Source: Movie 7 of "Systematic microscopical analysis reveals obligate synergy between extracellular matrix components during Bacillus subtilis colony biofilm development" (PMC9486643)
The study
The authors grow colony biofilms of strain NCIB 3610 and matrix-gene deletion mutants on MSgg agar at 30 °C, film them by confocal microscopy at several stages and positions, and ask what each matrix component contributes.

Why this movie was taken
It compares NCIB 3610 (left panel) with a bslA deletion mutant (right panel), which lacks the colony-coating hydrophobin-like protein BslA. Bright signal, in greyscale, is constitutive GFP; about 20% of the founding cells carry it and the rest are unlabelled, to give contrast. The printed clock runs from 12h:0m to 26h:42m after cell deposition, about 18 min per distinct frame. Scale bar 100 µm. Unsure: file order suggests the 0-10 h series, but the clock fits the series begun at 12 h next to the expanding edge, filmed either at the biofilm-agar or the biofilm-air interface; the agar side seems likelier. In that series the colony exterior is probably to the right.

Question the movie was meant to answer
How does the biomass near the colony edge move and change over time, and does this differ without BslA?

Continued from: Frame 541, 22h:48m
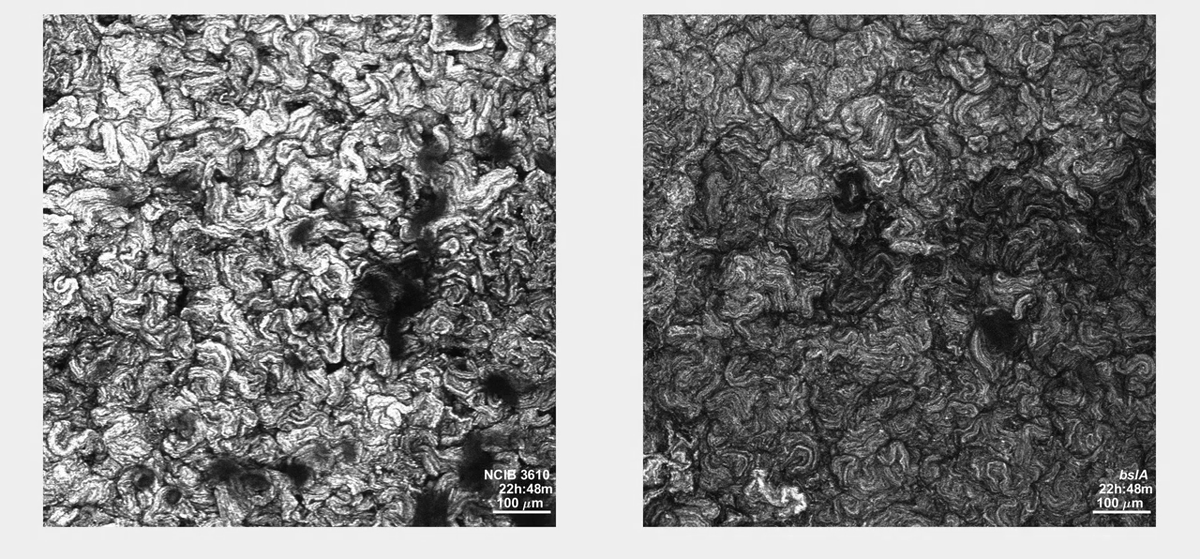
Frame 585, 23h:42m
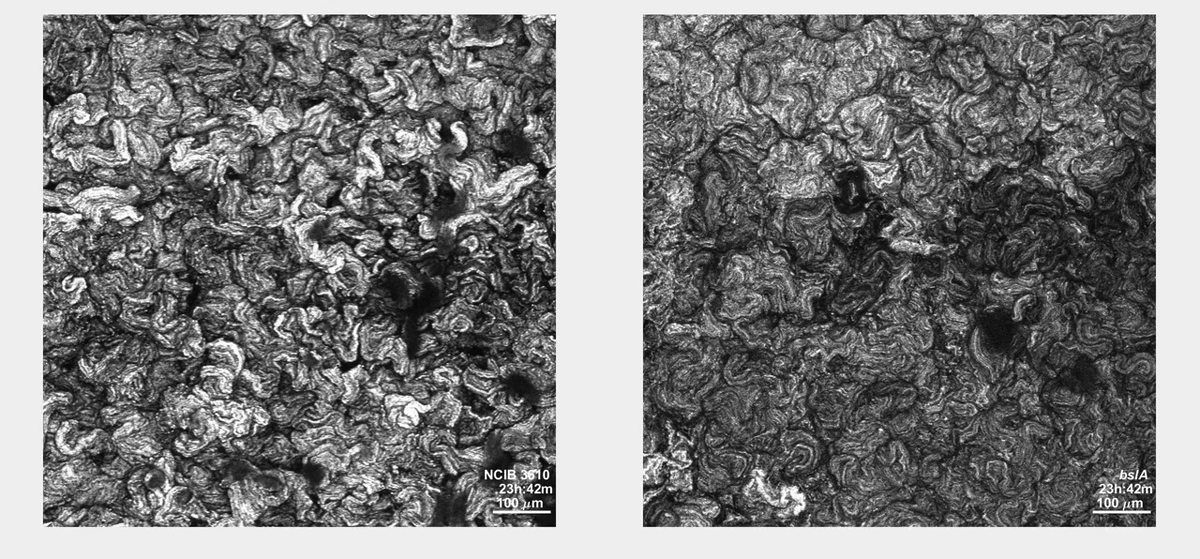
The wild-type mat keeps expanding outward as a cohesive, graded sheet and continues to slow. In 54 minutes its folded bundles travel about 17-21 µm in the interior and 25-34 µm from mid-field outward with loops intact (18 to 37 µm/h), about a quarter less than between 21h:18m and 22h:12m. The decline has continued over several intervals, so it exceeds step-to-step scatter. Growth may be weakening as nutrients or oxygen run short, or resistance ahead may be rising.

The wild-type signal dims, brightens and dims again. Each time it dims, the same bundles regain sharp ends; when it brightens, blurred patches cover them. Cells could not dismantle and rebuild folds so exactly in 18 minutes, so the mat is probably being sampled at alternating heights. The patches I read as a possible buckle line shrink back, which weakens that idea.

The nearly stationary *bslA* mutant opens a new dark hollow outward of its existing one by 23h:6m. It lightens at 23h:24m and returns by 23h:42m, suggesting continued local lifting without BslA, though lysis is not excluded.

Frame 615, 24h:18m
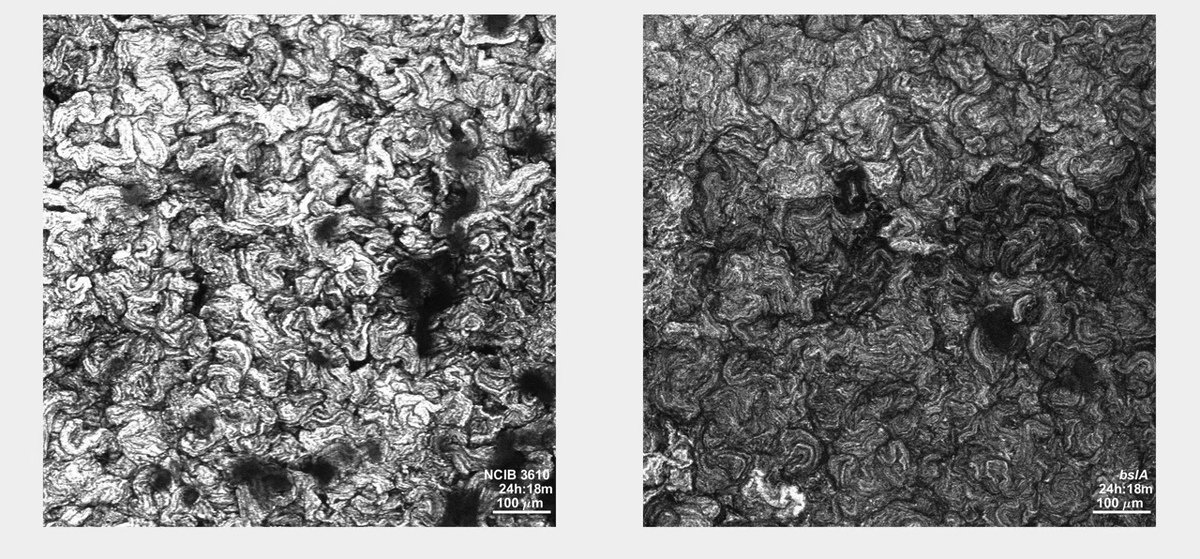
The wild-type mat keeps expanding outward as a cohesive, graded sheet, and its slowing continues. In 36 minutes its folded bundles travel about 9-11 µm in the interior and 14-20 µm farther out with loops intact, or 15 to 33 µm/h, roughly half the interior rate and just over half the outer rate of 20h. All parts slow together while the outside still leads, so the sheet is extending less each hour. Waning growth or rising resistance ahead could explain this.

Most wild-type biomass brightens again by 24h:0m and further by 24h:18m, while blurred dark patches reappear over the same bundle ends and folds as in earlier bright phases. Patches that return to the same bundles while travelling with them point to lasting relief in the mat, revealed by its height relative to the focal plane. The rough line across the flow also returns, so I discounted a buckle there too readily, though it remains unproven.

The *bslA* mutant stays nearly stationary, and the hollow opened by 23h:6m is still present, so that was a lasting local change.

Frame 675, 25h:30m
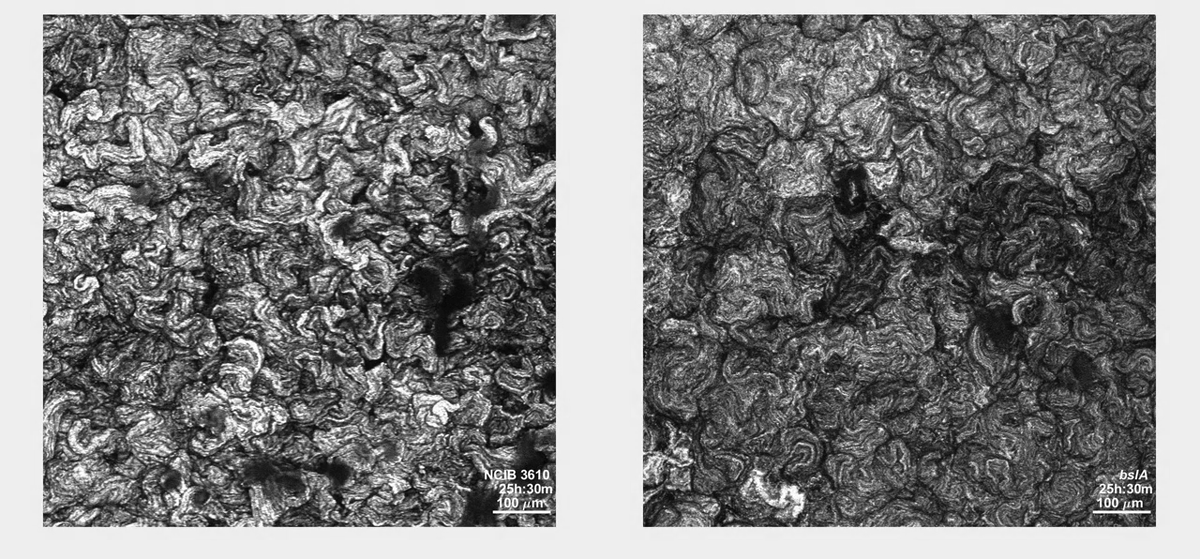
The wild-type mat still moves outward as a cohesive, graded sheet, at 13 to 28 µm/h. In 72 minutes its folded bundles travel only about 15-24 µm in the interior half and 29-34 µm farther out, under half the pace of around 20h. Their loops stay intact, so growth is not visibly diverted into new folding here. Probably growth is weakening as nutrients or oxygen decline, or resistance ahead is rising; thickening out of the plane is a third option this view cannot test. The arrest linked to iron depletion by pulcherrimin comes only after two to three days in this strain (PMC6613138), so it is an unlikely cause.

The wild-type signal dims by 24h:36m while its patches widen, stays nearly level overall to 25h:12m while interior and outer regions change in opposite directions, and falls by 25h:30m as the patches shrink. Patches therefore do not simply follow overall brightness. Hooked and curved bundles again emerge as the patches over them shrink, supporting lasting relief shifting against the focal plane. The deepest outer patch survives every dim phase, so it is probably a true gap or a strongly displaced region.

The *bslA* mutant stays nearly stationary. Its strands look slightly clearer at 25h:30m and its outer hollows less dark, possibly a small height shift.

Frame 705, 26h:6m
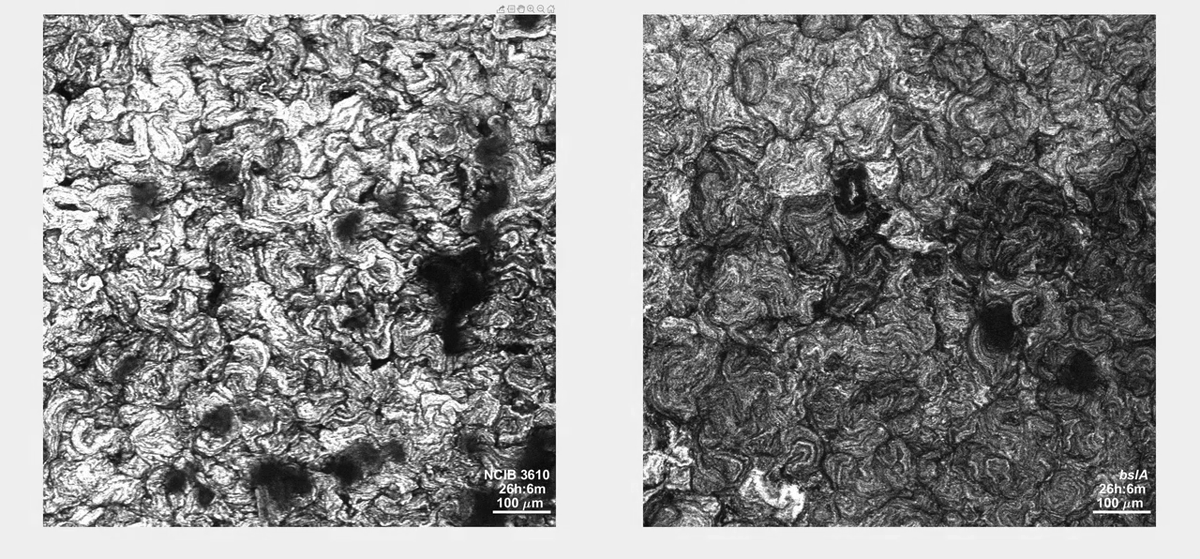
The wild-type mat still creeps outward as a cohesive sheet. In 36 minutes its bundles travel only about 7-8 µm in the interior and 10-15 µm farther out with their loops intact (11 to 25 µm/h), slightly slower again, so transport neither recovers nor stops, and this adds no evidence on why it slowed.

By 25h:48m wild-type signal rises in the interior but falls toward the outside, and by 26h:6m it rises strongly everywhere, with blurred patches reappearing over the hooked and curved bundles. One brightly looped bundle beside a patch fades first, then goes dark in part while its neighbours brighten, which fits a displaced fold leaving the focal plane better than cell death.

The *bslA* mutant stays nearly stationary, but its two outer hollows widen and darken again by 26h:6m. The fold ends inside their margins fade, while the bright curved bundles flanking the inner hollow stay visible. A similar exchange of signal therefore occurs locally here, so displaced relief probably does not require BslA, although a small loss of biomass remains possible.

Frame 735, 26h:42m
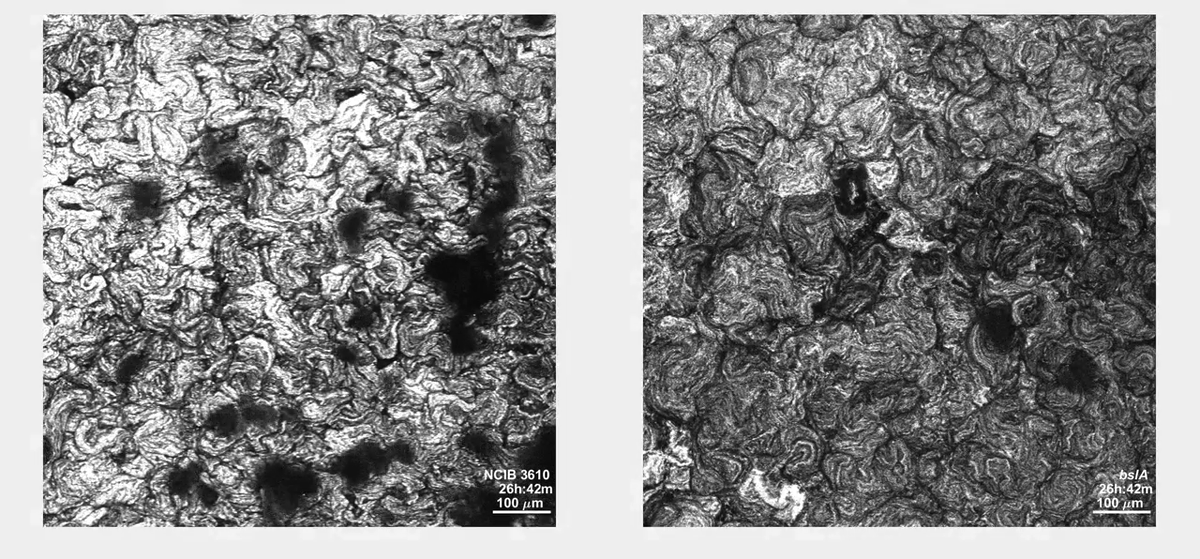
The wild-type mat is still creeping outward as a cohesive sheet at the slowed pace: over 36 minutes its folded bundles travel about 4-8 µm in the far interior and 10-13 µm farther out, with loops intact. Expansion is therefore weak but not finished at 26h:42m, and its cause stays untested.

Wild-type signal dims at 26h:24m, then rises strongly by 26h:42m, when blurred patches are among the widest yet. They cover bundles that were distinct 18 minutes earlier, and several outer ones nearly join the deepest patch in a band across the flow. This strengthens the case for a compressive buckle, but such bands have receded before.

The *bslA* mutant stays nearly stationary. Its outer hollows partly fill at 26h:24m and darken again less fully, so the biomass loss I left open at 26h:6m looks unlikely. Folding and local lifting occur without BslA; whether its loss reduces transport cannot be settled from one position per strain.

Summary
*B. subtilis* biofilm cells grow as end-to-end chains held in matrix. As they elongate against neighbours and agar, the chains come under compression, buckle and fold; growth, probably with matrix swelling, also pushes the mat outward. At 12h:0m both strains had folded interiors and longer strands toward the probable edge. In wild type, interior biomass then moved outward at up to about 50 µm/h while the outermost part nearly stopped, and the fast-moving zone swept outward, reaching mid-field by about 13h:30m and the outer part by 15h. Strands folded as it passed, and folding was largely complete by about 16 h. Thereafter the mat moved as a cohesive sheet with its outside leading, at about 39 (interior) to 65 (outer) µm/h at 16-18 h, 35 to 59 µm/h until about 20h:24m, then slowing steadily to 10 to 22 µm/h by 26h:42m. The *bslA* mat folded too, but most of it advanced only 10-40 µm by 16h:12m; its interior then crept back while folds tightened and hollows opened locally. Dark patches appeared in wild type from 12h:36m and were clear in the mutant by 14h:42m. Repeated brightening and dimming of the wild-type mat, with patches blurring over the same bundles, probably reflects relief shifting against the focal plane.

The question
The movie answers partly. It shows clearly how biomass near the edge changes: chains fold as compression moves outward (12h:0m to about 16 h), then wild-type folds are carried outward with little reshaping (18h:54m, 21h:18m, 23h:42m) and slow down. Folding and patch formation also occur without BslA. Transport differs strongly between these two fields: a bright whorl toward the mutant interior moves about 20 µm outward by 15h:36m, then returns almost to its starting place by 26h:42m. A second *bslA* field filmed over the same hours in this study likewise moves outward by no more than about 7 µm/h before creeping inward, so weak transport is not peculiar to this field. Uniform stage drift cannot explain the wild-type flow, which started late and leads on the outside. The movie still cannot attribute the difference to BslA, because it shows one position per strain and the distance to each edge is unknown. The early mutant strands looked finer, but that could reflect position or depth.

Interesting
First, the wild-type mat passes from compression to extension: before 15 h the interior outruns the outside, and afterwards the outside leads, lengthening the mat along the flow by about 4% per hour at 17 h and about 2% at the end. Growth may fill in, or the mat may thin. I am confident of the switch and unsure of the cause; thickness measurements and edge tracking would test it.

Second, dark patches return over the same travelling bundles; one spot darkens at 13h:12m, 17h:6m, 20h:24m and 21h:18m, and patches nearly join in a band at 26h:42m. They may be displaced folds, perhaps early wrinkles. Displacement is likely and wrinkling tentative; z-stacks with a labelled agar surface and a dead-cell stain would separate lifting from lysis.

Third, the mutant interior slips back inward at 1-3 µm/h after about 16 h while its outer part advances or stands still, and its signal roughly doubles over the movie, more smoothly than the fluctuating wild-type signal. The slip may be recoil or rearrangement of a mat that is held at its outside. Its cause is a guess, and a small drift could contribute; replicate colonies with beads in the agar and a constant reference dye would test both.

